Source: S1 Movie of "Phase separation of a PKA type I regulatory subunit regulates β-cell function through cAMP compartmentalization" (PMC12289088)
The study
The authors work in MIN6 cells, a pancreatic β cell line. They ask how RIα, a cAMP-binding regulatory subunit of protein kinase A (PKA), is organised inside the cell, and whether this organisation matters for cAMP signalling and β cell function.

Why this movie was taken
It is part of the first description of RIα in these cells. Live MIN6 cells overexpress RIα-GFP2 together with the PKA catalytic subunit, TagBFP2-PKA-Cα. One greyscale channel is shown, taken to be RIα-GFP2 (brighter means more RIα). Cells are filmed before and after adding forskolin (activates adenylyl cyclases) and IBMX (blocks phosphodiesterases), which together raise cAMP; the figure legend gives 50 µM and 100 µM. The printed clock, read as min:s, runs from -04:40 to 15:00, about 20 s per frame; a '+Fsk/IBMX' label marks treatment. A white arrow is the authors' pointer. Single panel; no scale bar; microscope not stated for this movie.

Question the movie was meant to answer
Does the distribution of RIα in the cell change when cAMP is raised, and how do any RIα structures behave over time?

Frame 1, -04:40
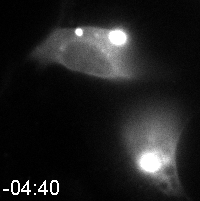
These two MIN6 β cells carry the cAMP-sensing half of PKA as RIα-GFP2, along with extra catalytic subunit, Cα, which is not visible in this channel. At low cAMP, an RIα dimer normally holds two Cα subunits inactive; cAMP binding to RIα unleashes their kinase activity, which in β cells helps potentiate insulin secretion. In other cell types, RIα forms liquid-like condensates that concentrate cAMP and PKA activity and are promoted by cAMP. Forskolin and IBMX will soon raise cAMP by driving synthesis and blocking breakdown, testing whether RIα redistributes here too.

Before the drugs, RIα already exists in two pools. A diffuse pool fills the cytoplasm and is weaker in the upper cell's oval nucleus, as expected for a mainly cytoplasmic regulator. The rest is packed into compact, rounded bodies: one large and one small near the upper cell's edge, and one large body in the lower cell. Their roundness fits condensates, but a still frame cannot separate liquid droplets from overexpression aggregates or RIα gathered on an organelle. Faint spots around the upper nucleus may be smaller clusters. The large bodies saturate the display, so their RIα enrichment and internal structure cannot be judged.

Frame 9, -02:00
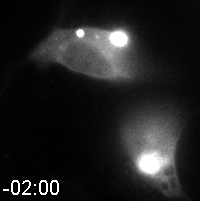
Before stimulation, both β cells keep RIα in the same two pools. Over 2 min 40 s the two bodies in the upper cell and the large one in the lower cell persist at about the same size, shifting only slightly, with no fusion, splitting or dissolution. The faint spot between the upper cell's two bodies also lasts, so it is probably a real small cluster rather than noise. The cytoplasmic pool neither visibly drains nor fills, and the nucleus stays dimmer.

This stability gives a baseline for judging the cAMP rise, but it does not settle what the bodies are. A liquid condensate at steady state can look unchanged while its RIα exchanges with the cytoplasm, and a solid aggregate would look the same. The upper cell's bodies stay apart, so their ability to coalesce is untested. Rounded gaps in the lower cell's tapering end are probably vacuoles or other organelles that exclude RIα.

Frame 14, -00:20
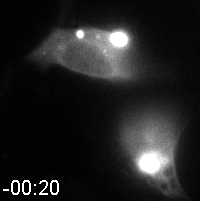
Just before stimulation, the β cells still hold RIα in the same two pools. The three large bodies keep their size and separation, and the cytoplasmic and nuclear levels show no clear change, so the large-scale arrangement has been stable for over four minutes at resting cAMP.

The upper cell's small clusters are less constant. The one between its two large bodies persists, while another beside the nucleus, on the side facing the largest body, becomes distinct over roughly the last minute. Faint points in the cell's tapering end sharpen and fade. The new point could be RIα assembling locally, but a small cluster drifting into focus would look the same, and this single channel cannot separate them. Either way, small RIα clusters can appear without the drugs, so one or two new spots after forskolin/IBMX would be weak evidence for a cAMP response; a sustained increase in many clusters, or a matching fall in diffuse RIα, would be stronger.

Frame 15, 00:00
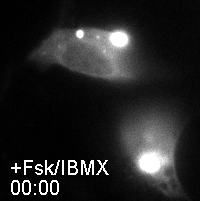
The β cells have just received forskolin and IBMX, and RIα has not yet visibly responded. Both cells keep their large bodies at the same size and position, and the diffuse pool still fills the cytoplasm around a dimmer nucleus. The small clusters in the upper cell also persist, with the one beside the nucleus slightly fainter, a change within its earlier flicker.

This is expected at the moment of addition: the drugs must mix and enter the cells before cAMP accumulates, usually over tens of seconds to minutes. cAMP should then load RIα's two binding sites and loosen its hold on Cα. In other cell types, extra Cα keeps much of RIα diffuse at rest, and raised cAMP lets more of it condense; if that holds here, the cytoplasmic pool is the likely source for new clusters. Neither cAMP nor Cα is visible in this channel, so this frame serves as the last baseline.

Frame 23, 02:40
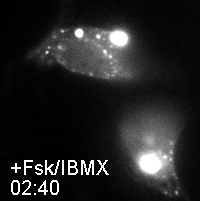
RIα is now condensing out of the cytoplasm, the sustained, many-cluster response the baseline lacked. Little changes for the first 20 s; at 40 s the upper cell's cluster between its two bodies brightens sharply, and by 1 min both cells gain new points. By 2 min 40 s they number about three times the baseline in the upper cell, and more in the lower cell's sharply focused part, along its edge and tapering end. RIα thus joins existing sites as well as forming new ones. The upper cell's smaller large body also takes some, its bright footprint growing by about a third. In the lower cell's tip, two touching points at 02:20 are replaced by one brighter cluster at 02:40, probably a fusion.

Meanwhile the upper cell's diffuse cytoplasm dims, by about a quarter toward its tapering end, until the nucleus no longer looks darker there; the lower cell's dims only slightly. The nucleus barely changes, which argues against bleaching, so RIα is draining into clusters. In other cells Cα inhibits RIα condensation and cAMP relieves this (PMC12369641), so cAMP probably frees RIα to self-associate; the delay would cover drug entry and cAMP build-up. Nuclear RIα may exchange too slowly to join. Recruitment to organelles remains possible.

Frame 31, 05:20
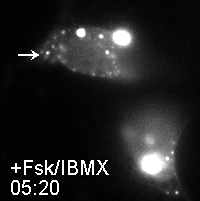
The burst of new RIα condensation has given way to remodelling of existing clusters, but the cytoplasm is still supplying them. No general wave of new points appears, yet the upper cell's cytoplasm between the nucleus and the largest body loses roughly another fifth of its signal, while the tapering side has nearly levelled off. Meanwhile the bright cluster at the arrow gains about half again in signal, and the smaller large body keeps widening. RIα is thus moving toward a new balance between diffuse and clustered states while cAMP probably stays high.

Some small clusters become fewer while neighbours stay bright, notably along the lower cell's edge. Beside the upper nucleus, one of two adjacent points stays compact while its partner fades to a smear; RIα transfer or loss of focus could explain this. The bright cluster at the arrow moves away from its neighbour on the nuclear side, so proximity alone does not make clusters coalesce, and a fainter one at the arrow tip stays separate. In the lower cell, a blurred body beyond the large one stands out more as its surroundings dim, probably RIα clustered out of focus.

The upper cell's tapering tip also shortens, mostly by 03:40. Cytoskeletal relaxation through PKA is possible, but ordinary edge retraction would look the same, and this movement can shift clusters without active transport.

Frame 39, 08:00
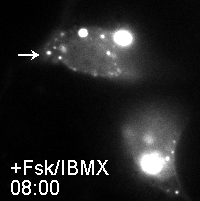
Two RIα clusters in the upper β cell's tapering end now very probably fuse, behaviour expected of liquid-like condensates. The faint cluster at the arrow tip steadily closes on its bright neighbour from 05:20, touches it by about 06:20 and stays visible as a shoulder through 07:20. By 07:40 a single cluster remains. The joined object relaxes from elongated to round within about 20 s of losing the shoulder, stays round, and carries roughly the signal of the two together. Such a steady approach and rounding are hard to explain by focus drift or by RIα leaking from one cluster to the other, though overlap in depth is not strictly excluded. In other cells, newly formed puncta of the related subunit RIβ coalesce within minutes of the same drugs (PMC12369641).

Nearby, of a hazy pair at the cell edge, one cluster brightens into a compact point by 07:40 while its partner fades without approaching. RIα transfer or a focus change fits that better than fusion.

The diffuse pool stays low without obvious further drainage. The upper cell's smaller large body has kept growing, its bright footprint now about 60% larger than at drug addition; the two larger bodies gain only about 10–15%, and part of such creep predates the drugs. In the lower cell, a small cluster stays beside the large body without fusing, perhaps because they lie at different depths or are held apart.

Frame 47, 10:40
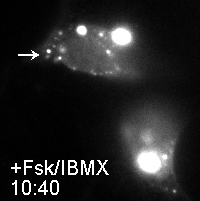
RIα has nearly settled into a plateau in both β cells: the clusters formed after the cAMP rise mostly persist, with no new wave of condensation and no clear refilling of the diffuse pool. IBMX probably helps sustain this state by blocking cAMP breakdown, though cAMP itself is not measured here. The fused cluster in the upper cell's tapering end stays round and holds its signal. Its bright neighbour at the cell edge still gains about 40%, mostly by 09:20, with no partner seen merging, so it may be taking RIα from the cytoplasm or from smaller clusters, or coming into focus. These two stay separate, as do the clusters near the large bodies; attachment to cell structures or different depths could keep them apart.

Smaller clusters are less constant. In the lower cell, two points along the edge fade, mostly after 09:20, while the brighter one beside the large body remains. RIα could be leaving small clusters for larger ones, but the lower cell's tip cluster also dims and both cells shift together by 10:40, so a focus change is at least as likely. The same shift could explain faint points newly visible beside the upper cell's bright pair.

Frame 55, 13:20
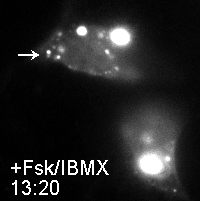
RIα holds its high-cAMP distribution in both β cells: most bright clusters persist, no new wave forms, and the diffuse pool does not recover. More than 13 min after the drugs, this looks like a sustained state rather than a transient pulse, probably because cAMP stays elevated.

The clusters shift but do not clearly fuse. The bright pair in the upper cell's tapering end draws slightly closer yet stays separate. In the lower cell, the large body and its small neighbour drift together toward the tapering end, keeping their spacing, while the tip cluster hardly moves. They are probably carried by the same moving cytoplasm or held in a common structure.

The cluster between the upper cell's large bodies softens into a haze by about 12:00, while one at the opposite end of that cell sharpens. Dissolution and growth are possible, but such opposite changes, without clear refilling of the diffuse pool, fit clusters changing depth.

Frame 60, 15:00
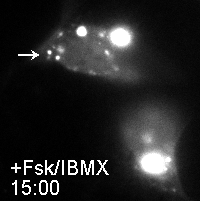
RIα stays condensed in both β cells to the end of the recording, with no general dissolution or visible refilling of the diffuse pool. In the lower cell, the large body closes the gap to its small neighbour by 15:00, but the neighbour keeps its own outline. A second small cluster at the large body's edge, a bulge from about 13:40 and a distinct point by 14:40, also stays recognisable. Both could be docking or early, slow coalescence, but saturation and overlap in depth could make separate bodies appear to touch, so fusion here remains unproven.

In the upper cell, the bright pair stays compact and separate, and the cluster that fused earlier has not split. The cluster between the large bodies sharpens again, which favours the earlier focus explanation over dissolution. The smaller large body now has nearly twice the bright footprint it had at drug addition, so it has probably kept taking up RIα, although saturation hides how much.

Overall, raised cAMP was followed within about a minute by a lasting shift of RIα from cytoplasm into clusters, at least one pair of which very probably fused. Without drug washout, reversibility is untested, and overexpression may exaggerate the response.

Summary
RIα is the cAMP-sensing subunit of PKA and restrains the catalytic subunit Cα until cAMP binds. From -04:40 to 00:00, both β cells hold RIα as a diffuse cytoplasmic pool plus three large, fairly stable bodies. A few small clusters in the upper cell come and go. Forskolin and IBMX arrive at 00:00. RIα clusters brighten or appear between 00:40 and 01:00 and multiply through 02:40, while the upper cell's cytoplasm drains until about 05:20–06:00 and its nucleus barely changes, so RIα probably condenses out of the diffuse pool. In other cells, Cα inhibits RIα condensation and cAMP relieves this (PMC12369641); the same mechanism is likely here, but neither cAMP nor Cα is shown. Remodelling follows. At the arrow, a faint cluster closes on a bright one and the two become a single round cluster by 07:40, very probably by fusion; nearby clusters brighten or fade without merging. The clustered state lasts to 15:00 without clear refilling of the cytoplasm. The upper cell's smaller large body grows throughout.

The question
Largely answered. RIα distribution clearly changes after the drugs: compare -00:20, with its filled cytoplasm and few points, with 05:20, with many clusters and a drained cytoplasm in the upper cell. The stable baseline and the onset within about a minute support a response to raised cAMP. In the companion movie, cells with the RIα-Y122A mutant already hold many clusters and show no burst of new ones after the same drugs, which argues against a general drug or imaging artefact, though those cells start from a different state. The clusters are long-lived: many persist through 10:40 and 15:00. The approach, contact and rounding at the arrow from 05:20 to 07:40 support liquid-like behaviour, as does a probable earlier fusion in the lower cell's tip at about 02:40. Internal exchange is not measured, and overlap in depth cannot be strictly excluded. With two overexpressing cells, no vehicle control and no washout, specificity and reversibility stay open.

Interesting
1. Large RIα bodies exist before stimulation despite extra Cα. After the drugs, the upper cell's smaller one enlarges its bright footprint by roughly half by 05:20–06:00 and nearly doubles it by 15:00; the two larger ones gain less, partly before the drugs. They may be condensates that still recruit RIα, or aggregates with glare exaggerating their growth. Confidence is good for the smaller body's growth, low for their nature. Test with unsaturated imaging, FRAP, Cα imaging and endogenously tagged RIα.

2. One pair at the arrow very probably fuses within minutes, yet other close neighbours stay apart, and clusters line the upper cell's lower edge. RIα condensates may be liquid but often tethered to membrane, cytoskeleton or organelles. The contrast is fairly clear; tethering is a guess, since a thin edge also shows clusters best and neighbours may lie at different depths. Test with membrane and organelle markers, fast 3D imaging, and actin or microtubule disruption.

3. The upper nucleus forms no obvious clusters and loses little signal while the cytoplasm drains. Nuclear RIα may exchange slowly or be too dilute to condense. Confidence is low, because out-of-focus light may contribute. Test with confocal sections, nuclear photobleaching and nucleus-targeted RIα.

